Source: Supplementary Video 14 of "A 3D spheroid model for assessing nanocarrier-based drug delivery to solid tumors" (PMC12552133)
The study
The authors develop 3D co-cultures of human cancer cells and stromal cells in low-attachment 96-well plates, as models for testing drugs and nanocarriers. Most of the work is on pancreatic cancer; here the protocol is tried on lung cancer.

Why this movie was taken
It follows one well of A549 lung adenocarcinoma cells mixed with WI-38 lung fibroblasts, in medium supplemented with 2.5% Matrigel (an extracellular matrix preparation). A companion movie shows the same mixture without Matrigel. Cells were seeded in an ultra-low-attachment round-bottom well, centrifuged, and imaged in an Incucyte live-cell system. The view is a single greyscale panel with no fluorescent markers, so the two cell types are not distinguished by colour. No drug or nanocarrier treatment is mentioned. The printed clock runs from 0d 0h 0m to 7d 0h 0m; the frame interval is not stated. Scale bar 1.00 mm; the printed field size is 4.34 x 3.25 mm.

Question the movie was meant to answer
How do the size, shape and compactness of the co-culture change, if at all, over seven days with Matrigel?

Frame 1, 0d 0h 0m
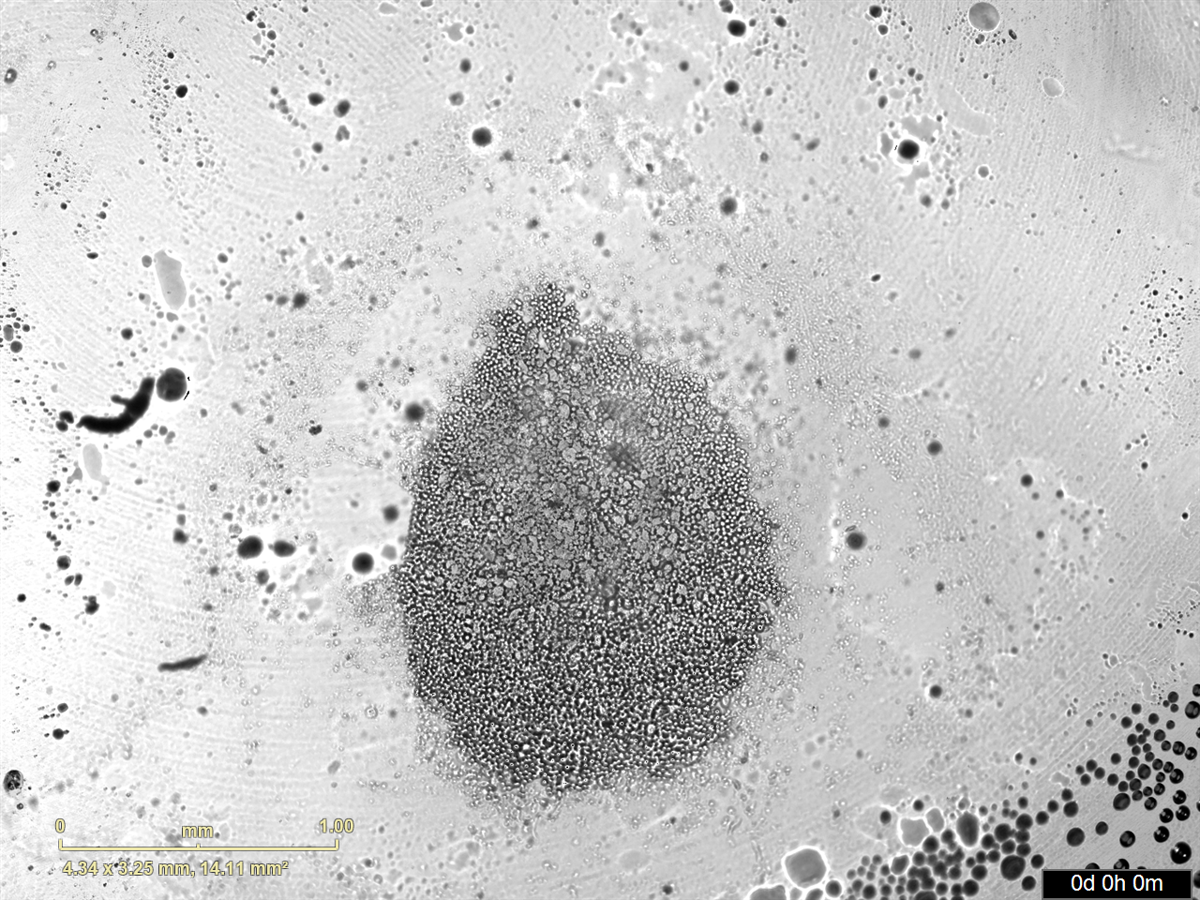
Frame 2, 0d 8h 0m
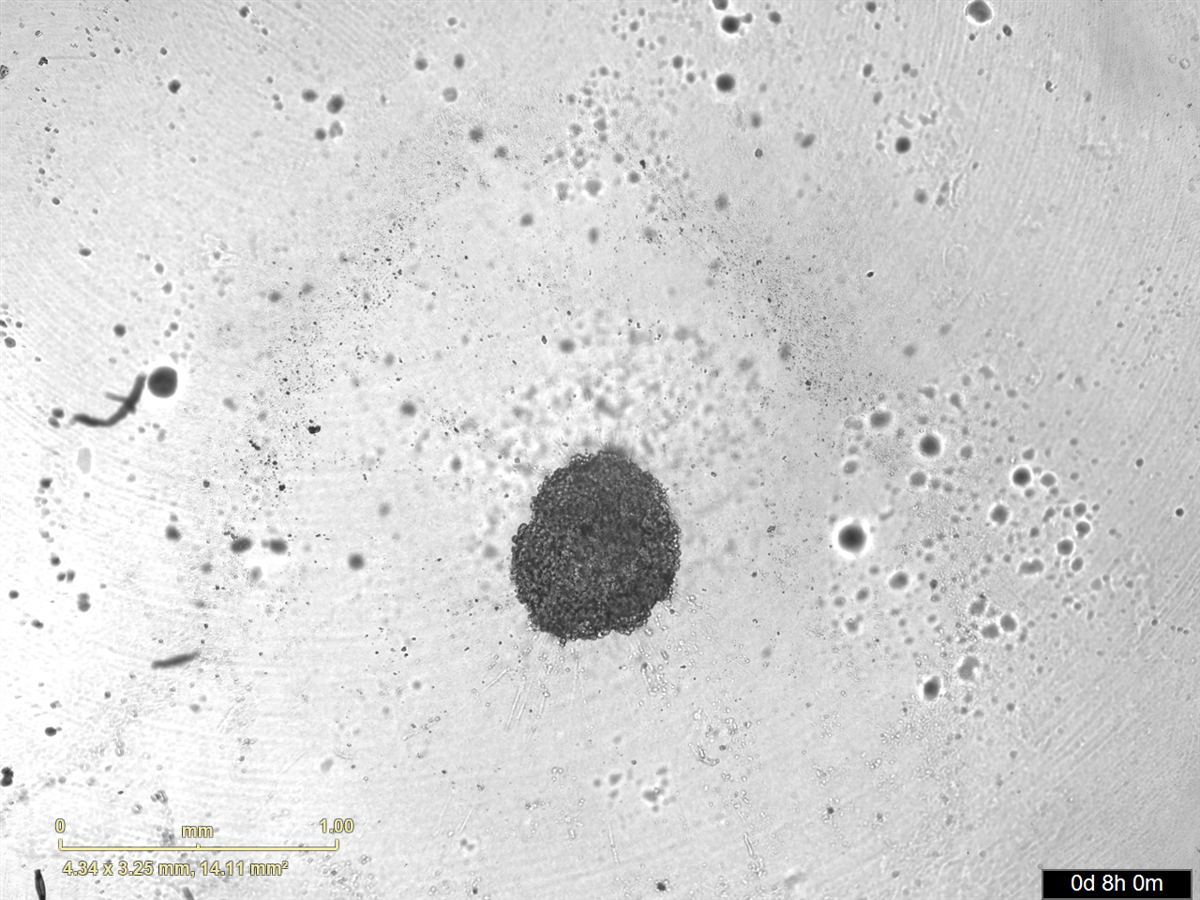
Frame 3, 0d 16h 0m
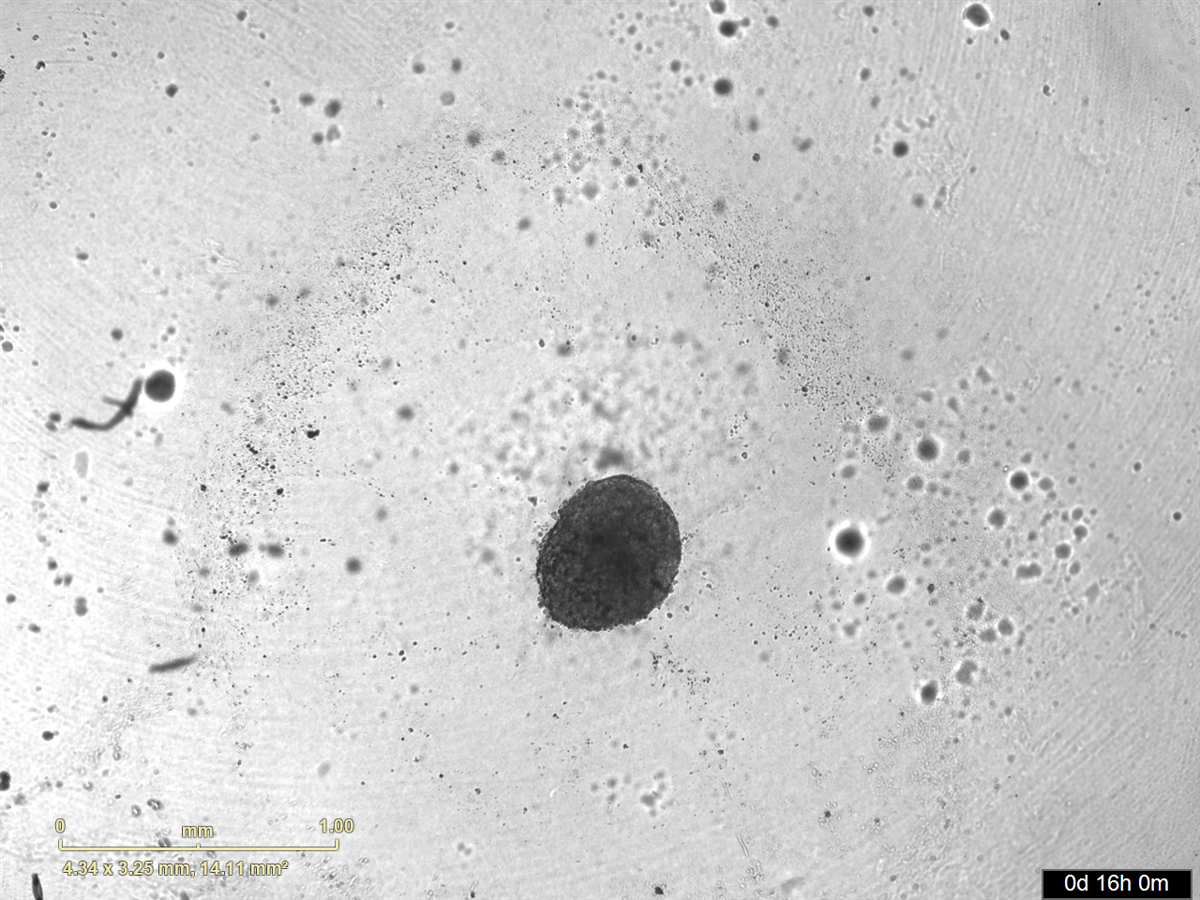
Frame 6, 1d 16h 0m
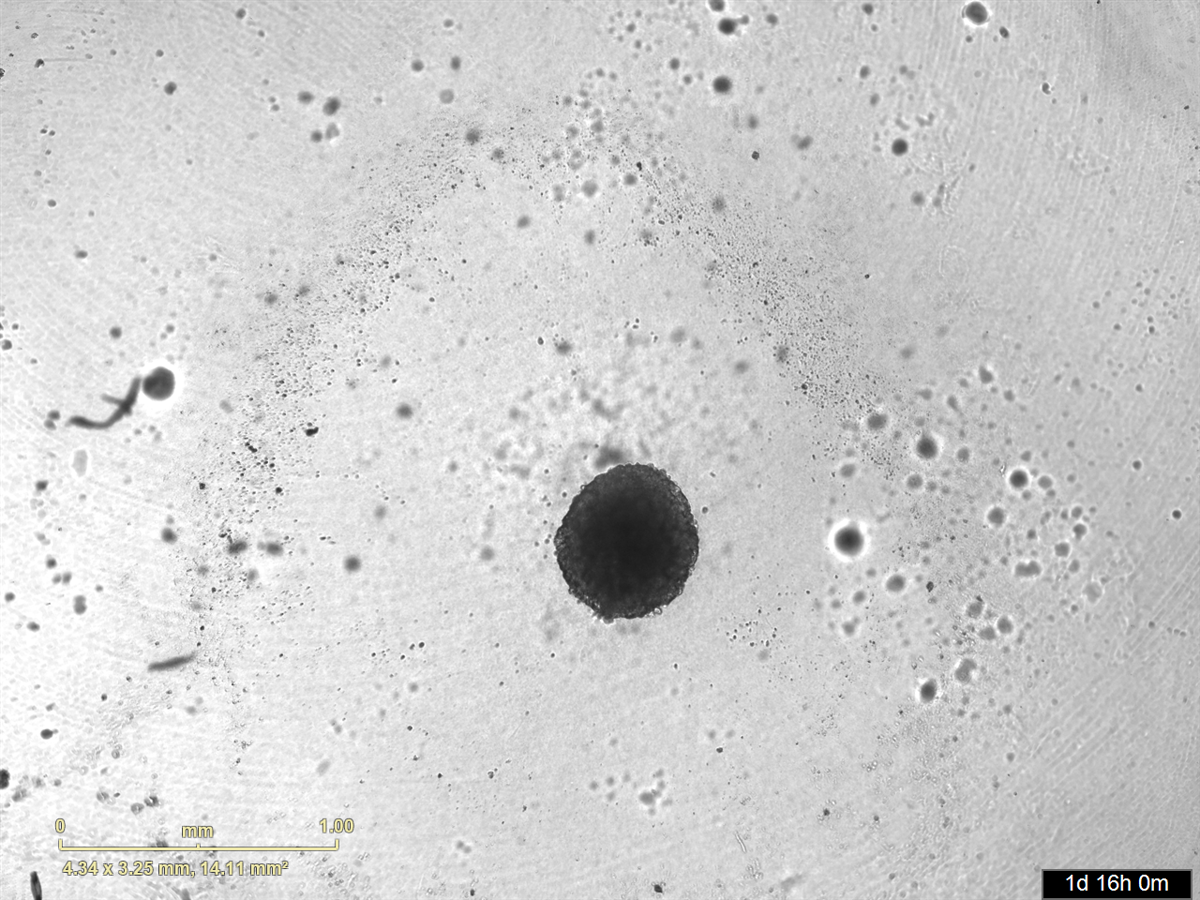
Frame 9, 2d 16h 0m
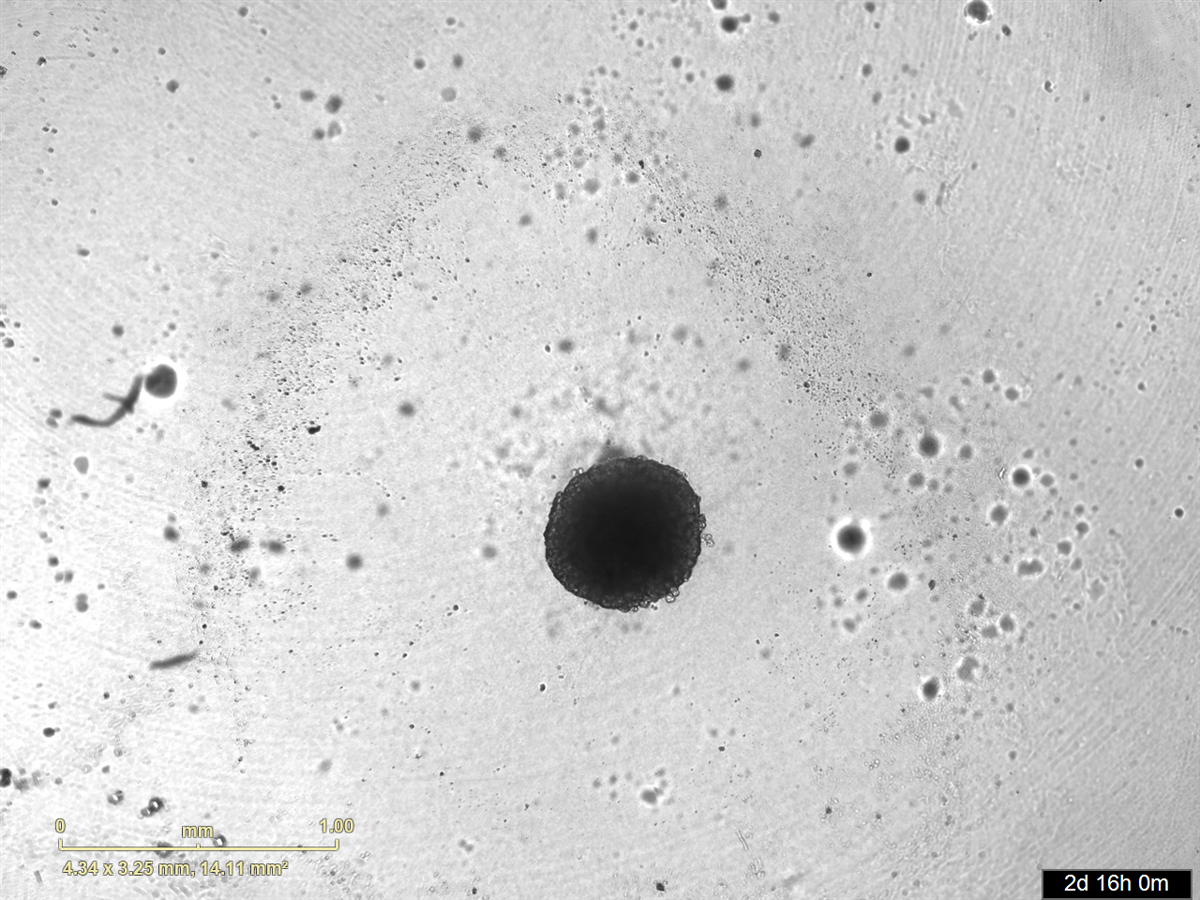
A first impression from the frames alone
With Matrigel, a sheet over a millimetre wide collapses onto one centre within 8 h instead of breaking up. Seen: a pear-shaped sediment of about 1.4 by 1.9 mm becomes one body of about 0.6 by 0.7 mm by 8 h, from about the same centre and with few cells left behind. Earlier notes record the Matrigel-free companion as broken into clumps at 8 h and ragged, at about 0.75 mm² against 0.40 mm², at 7 d. Known: contracting cell sheets stay whole only if tension passes between cells faster than the contacts fail. Inference: dilute Matrigel may act less as a scaffold than as a continuous load-bearing link, so many local pulls become one global contraction. The decisive event falls between the first two frames.

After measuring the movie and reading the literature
Matrigel makes the cell sheet collapse whole
With a little Matrigel, a settled disc of lung cancer cells and fibroblasts shrinks as one piece within eight hours, whereas a similar disc without it tears open into holes and strands; the paper already shows this outcome, and why it happens is untested.

What cannot be decided comes first: no movie tests whether Matrigel carries load. That needs labelled matrix, inhibitors and single-cell-type wells, and each condition here is one well.

The observation holds. A549 lung cancer cells and WI-38 fibroblasts, spun down with 2.5% Matrigel, first lie as a pear-shaped sheet of 2.38 mm². Eight hours later they are one rounded body of 0.36 mm², centred within about 0.1 mm of the start. Nothing between those frames was recorded.

The Matrigel-free companion starts at nearly the same area. It does not fall into clumps by 8 h, as first noted: 19 holes open in a network still mostly connected, and by 16 h the largest piece holds 57% of the area. Most fragments later rejoin a ragged central mass. The contrast is contracting whole against tearing and slowly regathering.

Across the pancreatic movies, early collapse as one body occurs in 3 of 3 Matrigel wells, counting this one. In PANC-1 with stellate cells it is well advanced at 3 h. Matrix-free wells differ among themselves. The lung mixture breaks up; PANC-1 opens small holes but stays one connected sheet and compacts over days; BxPC-3 contracts whole, from 1.32 to 0.32 mm² in 12 h. Break-up is thus 1 of 3 and hole-opening 2 of 3. Matrigel is not required for coherent contraction. Nor does it always make a neater body: BxPC-3 with Matrigel shifts across the well and ends multi-lobed.

Is Matrigel a load-bearing link? By eye, strands radiate from the aggregate in 3 of 3 Matrigel wells, faint in two and strong in BxPC-3, where a wrinkled film seen at 0 h gives way to cables over a millimetre long by 3-6 h. This suggests cells pulling on matrix outside the sheet. Its composition, its tension, and any bridging inside the sheet are untested. Integrin signalling that raises adhesion or contractility would fit as well.

The paper presents the outcome already. Fig. 6A shows both lung wells daily, Fig. 6C plots the fall in diameter by 8 h with small error bars, and the text says loose aggregates become dense spheres. A PANC-1 dose series and collagen I agree. Matrix-mediated cohesion through fibronectin and hole-driven retraction of contractile sheets are known.

Verdict: true, ordinary for this method, in the source paper. Left over are the perforation step and the strands, the latter a lead for labelled laminin and imaging every few minutes.

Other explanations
1. Matrigel as a signal (integrin engagement raising contractility or cell-cell adhesion) rather than a mechanical link: about 35%, not separable here. For: contraction is faster as well as more coherent; PMC6361217 finds E-cadherin indispensable and FAK inhibition acting line-dependently. Against: strands suggest matrix is pulled, though only outside the sheet.
2. Lower friction or adhesion to the plastic, or contraction already under way before frame 1: about 20%. For: PANC-1 + Matrigel is already small and pear-shaped at 0 h, starting diameters differ in Fig. S2C, and 30 min settling plus 15 min centrifugation precede imaging. Against: the A549 pair starts at near-equal area (2.38 versus 2.2-2.3 mm²).
3. Chance difference between wells: under 10% for the collapse with Matrigel. Against it: Fig. 6C plots small error bars, about 1.54 mm at 0 d and about 0.65 mm at 8 h (read off the plot), against my 0.68 mm. For the tearing pattern without Matrigel chance cannot be excluded: one well, no replicate plotted in Fig. 6C that I could identify.
4. Drift or the spin itself: excluded; landmarks stay within 7 px and shrinkage follows the spin.

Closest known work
Nearest: PMC12552133 (source, opened): same wells, same outcome, plotted. Left over: the perforation step before 16 h, the strands, and any mechanism.
PMC6361217 (opened): time-resolved aggregation and compaction; E-cadherin and actin required. Differs: no added-Matrigel comparison in the passages read.
PMC2912296 (opened): alpha5beta1 integrin and soluble fibronectin drive compaction, and an interconnected matrix gives cohesion. Already states matrix as a cell-cell link; differs in fibronectin, hanging drops, days.
PMC10008632 (opened): contractile smooth-muscle sheets open holes, then retract into clusters. Same sequence as the Matrigel-free lung well; differs in adherent sheets of one cell type.
PMC7311540 (opened): MiaPaCa-2 does not compact in plain round-bottom wells; methylcellulose helps; Matrigel only as embedding.
PMC3359283, PMC3184095 (openings only): fibronectin matrix assembly promotes cohesion.
From memory, not found by search: Ivascu & Kubbies 2006, dilute basement membrane turning loose aggregates compact. A lead only.

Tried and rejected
'Broken into clumps at 8 h' without Matrigel: it is a perforated but mostly connected network at 8 h and separates by 16 h. Matrigel as a necessary link: against it, BxPC-3 without Matrigel. 'Onto one fixed centre' as general: the A549 centre is stable, but the aggregates in PANC-1 and BxPC-3 with Matrigel shift downwards by several tenths of a millimetre, and BxPC-3 + Matrigel ends multi-lobed with satellites. 'Matrigel gives a smaller mass': not general; with BxPC-3 and late PANC-1 the Matrigel mass is as large or larger. Automatic segmentation of the PANC-1 and BxPC-3 Matrigel wells failed (debris and strands merged); sizes there are scale-bar readings. A check returned no output. Unequal starting area in the lung pair: rejected. Final number of centres: the matrix-free lung well also ends on one main mass, so the difference is speed and tearing.

